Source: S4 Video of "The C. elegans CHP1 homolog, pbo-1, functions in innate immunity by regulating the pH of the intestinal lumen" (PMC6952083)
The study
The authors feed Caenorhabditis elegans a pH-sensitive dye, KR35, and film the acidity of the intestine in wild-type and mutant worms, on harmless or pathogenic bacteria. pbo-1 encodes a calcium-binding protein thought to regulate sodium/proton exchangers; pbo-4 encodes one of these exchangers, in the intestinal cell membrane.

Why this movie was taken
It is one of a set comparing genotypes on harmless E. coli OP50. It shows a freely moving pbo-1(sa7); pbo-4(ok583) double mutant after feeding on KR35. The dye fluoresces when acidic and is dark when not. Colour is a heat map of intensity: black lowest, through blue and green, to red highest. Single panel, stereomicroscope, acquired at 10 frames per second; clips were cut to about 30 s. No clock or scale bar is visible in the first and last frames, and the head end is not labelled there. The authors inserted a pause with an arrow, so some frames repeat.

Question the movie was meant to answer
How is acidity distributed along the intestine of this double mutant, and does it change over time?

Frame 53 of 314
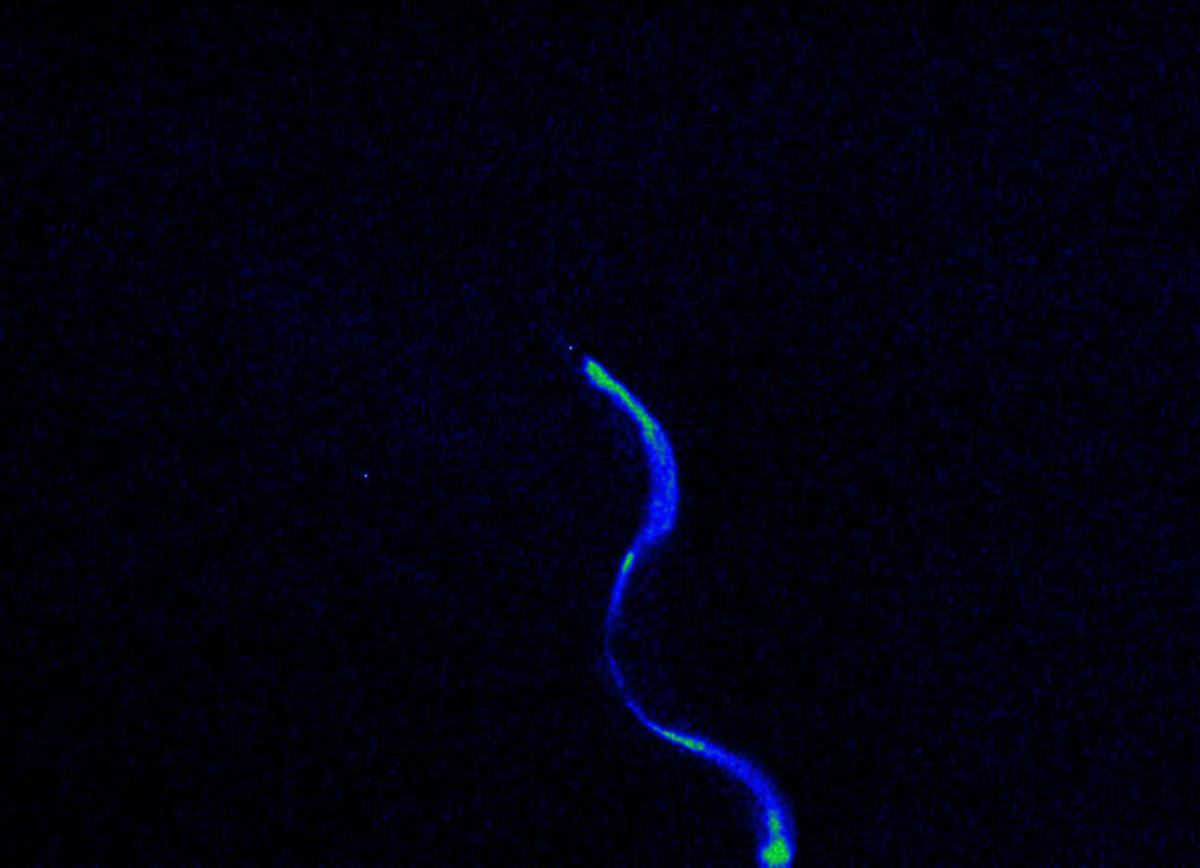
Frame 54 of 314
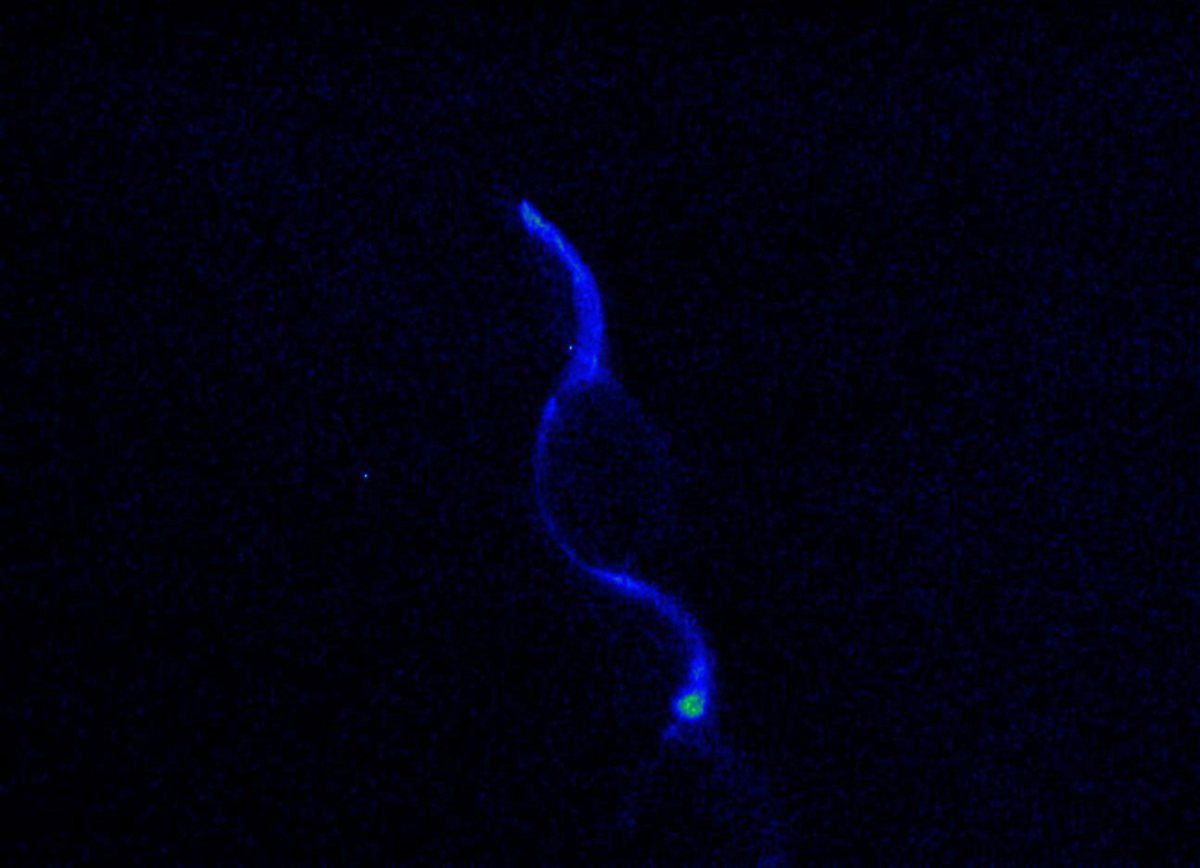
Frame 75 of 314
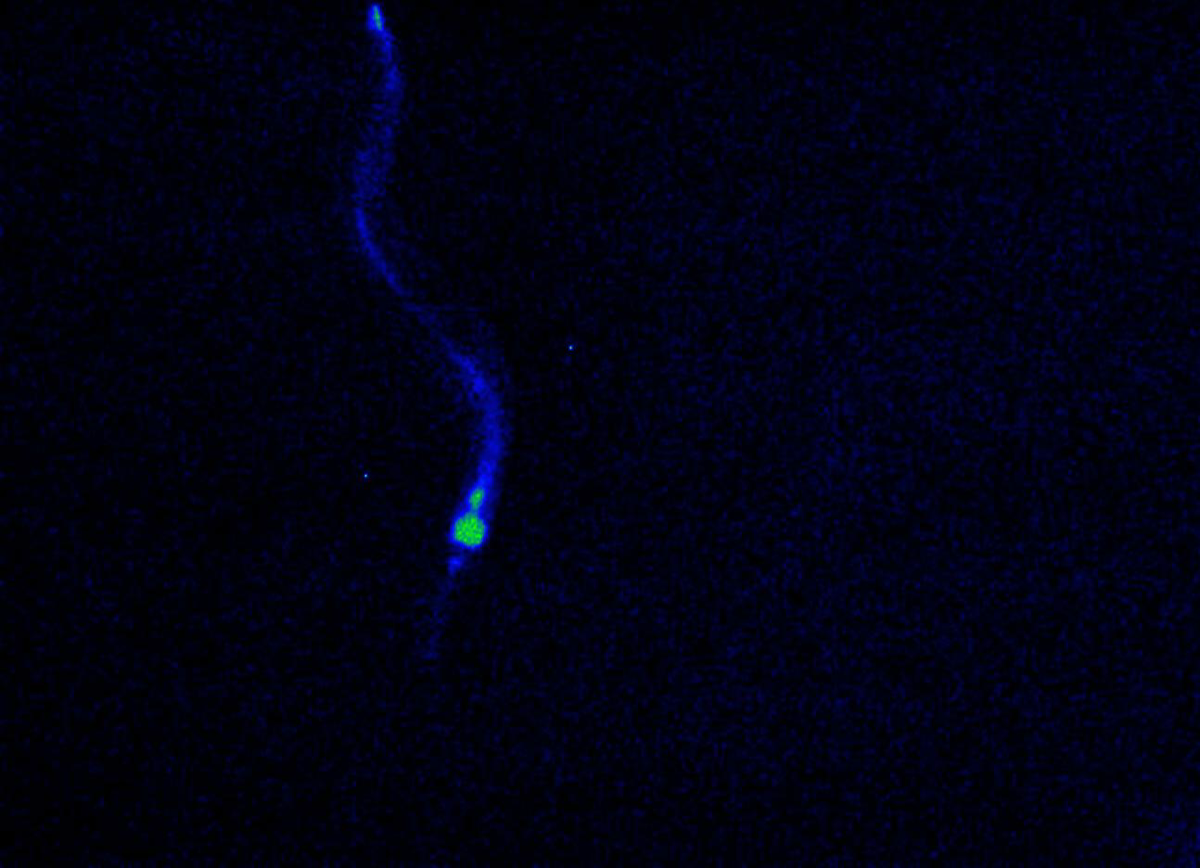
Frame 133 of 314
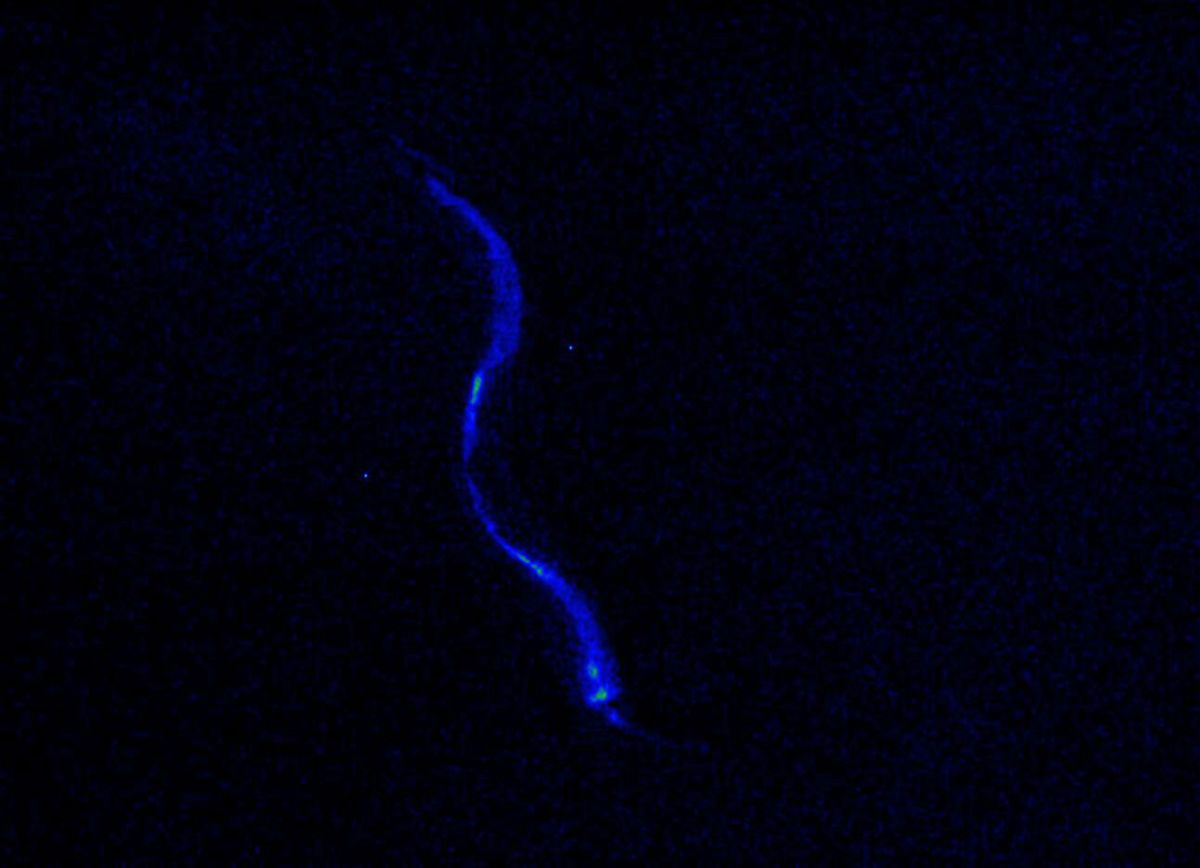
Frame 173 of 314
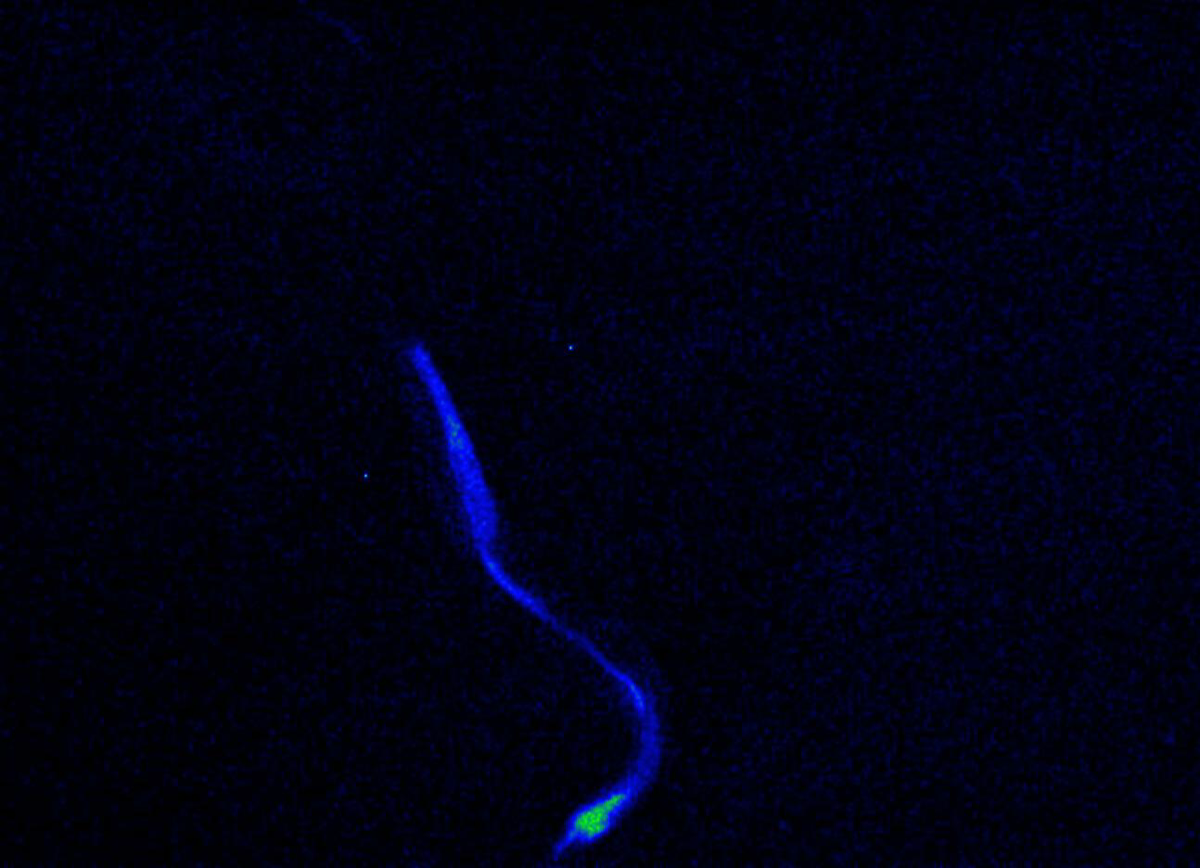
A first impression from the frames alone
Anterior acid signal is high at rest and drops only briefly around the probable defecation. KR35 fills a compact bulb in sharp frames from the start to frame 75. By frame 81 it has collapsed to two specks, it stays weak through frame 135, and it is back by frame 144. The bulb is then strong to the end. Without the authors' pause, the weak state lasts only about 3 s. In wild type the bright anterior state is the brief one, so the time course is inverted. A persistent acidic front may be the known mutant phenotype; the transient loss and fast rebuilding in place are less expected. Local V-ATPase activity, trapped dye, or lumen squeezing and reopening could each explain it (inference).

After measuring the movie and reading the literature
Mutant worm's front-gut acid briefly vanishes, then returns
In the one double-mutant worm filmed, the acid-dye signal at the front of the gut, normally bright, faded once for about three seconds after the rear of the gut had begun to fade, then returned in place; the authors already state this loss and draw the bright-dim-bright sequence.

What is missing comes first: there is no pH-insensitive dye, no visible expulsion, and only one cycle of one double-mutant animal. The cause is therefore untested. What can be checked is whether the event is real and whether it was known; both answers are yes.

The front of the gut carries a compact bright bulb. It holds near 0.48 on the inverted colour scale through frame 78, falls to 0.32 at frame 81 and 0.22 at frame 87, sits near 0.25 in frames 99-102, and is back to about 0.44 by frame 150. Thirty frames are exact copies from the authors' pause, which leaves about 3 s of real weakness. Blur is unlikely as the cause, because small specks stay resolved and local integrated signal falls by about a third. Visible gut area also falls slightly, so squeezing contributes at most in part on this evidence but is not excluded.

The rest of the gut takes part. The posterior begins to fade about 3 s before the front and recovers more slowly, though the tail lies at or off the picture edge for part of that fall.

In the four other movies opened, none shows the full bright-dim-bright sequence. Both wild-type movies show the opposite at the arrow, a brief rise; S1 also shows extra rises. Afterwards the wild-type front only returns to its dim resting level. The pbo-1 animal shows no sustained change. The pbo-4 animal has a standing bulb that fades, but half of the fade is a slow drift before the arrow and no clear refill is seen before the clip ends. So the first reader's 'inverted' is fair for the state at the arrow, in one animal, and no wider.

The source paper states that double mutants regain oscillations and that protons are evacuated from the anterior during the MAT. Fig 1 draws bright, dim, bright, and Table 1 scores MATs in 14 of 15 animals. The loss and rebuilding that seemed unexpected are thus in print; only the refill speed and the lag are unplotted. A later paper says the pbo-4 effect on lumen pH is disputed between dyes.

Proton removal followed by local re-acidification fits best, at about 80% for the authors' general account. V-ATPase, trapped dye and lumen movement were not tested. The finding is real and already reported.

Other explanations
1. Squeezing or movement of gut contents (about 15%). For: contraction is expected near defecation; KR35 is a single-wavelength dye; visible area does fall by up to about 10-15% at the dip. Against: integrated signal falls by about a third, more than the area, and the posterior begins to fade in field seconds before. Not excluded without a reference dye.
2. Focus, motion blur or stage shift (about 5%). For: the stage moves at frame 79, as the dip starts; frames 88-98 are blurred; overall sharpness is a little lower after it (0.22 to 0.17-0.20), which dimming alone would also give. Against: unblurred frames 81-87, 99-102 and 133-138 are all low with specks resolved.
3. The authors' pause (rejected as cause): it stretches the weak state, but about 3 s remains.
4. Bleaching or saturation (rejected): the signal recovers, and the red channel stays near 100.
5. An inverted wild-type time course, the first reader's phrase (partly right): resting level and sign at the arrow are reversed, in 1 double mutant against 2 wild-type movies. What is shared is only that posterior dimming accompanies or precedes the anterior event.

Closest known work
PMC6952083 (source, opened) is nearest: same genotype, dye and movie, with the anterior loss stated and its return drawn. What is left as unplotted detail is the roughly 3 s duration, the lag between ends and the faster anterior refill, each from one event.
PMC9374441 (Kaulich 2022, passages read): KR35 in acd-5 mutants; describes the wild-type posterior-to-anterior transition and calls the pbo-4 effect on lumen pH controversial (KR35 against Oregon Green). No double mutant or anterior dip in the passages read.
PMC2350219 (Pfeiffer 2008): tried, not in the open collection. Bender 2013, the first KR35 paper: not found by search; neither was read.

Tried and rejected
Two tracking scripts ended without output; a first segmentation cut the worm at its dim middle and its values were discarded. Expulsion timing could not be measured. Focus, pause, bleaching and saturation were examined and rejected as the main cause.
Positive control: the measure finds the wild-type MAT in S1 (to 0.61) and S5 (about 0.06 to 0.27). Negative control: pbo-1 S2 is about 0.67-0.76 in most of the sampled frames, with lower isolated readings (for example 0.27 at frame 52, 0.51 at 166, 0.56-0.63 elsewhere); frames 80 and 160 were viewed and are motion-blurred, the others were not viewed.
Against a simple wild-type contrast: S1 has several further anterior rises (to 0.47 near frame 85, 0.27 near 178, 0.54 near 286), although its caption says a single MAT.
Withdrawn from my first draft: that the late anterior neutralisation is shared with wild type, and that loss of pbo-4 alone may be enough for the pattern; the controls do not support either firmly.

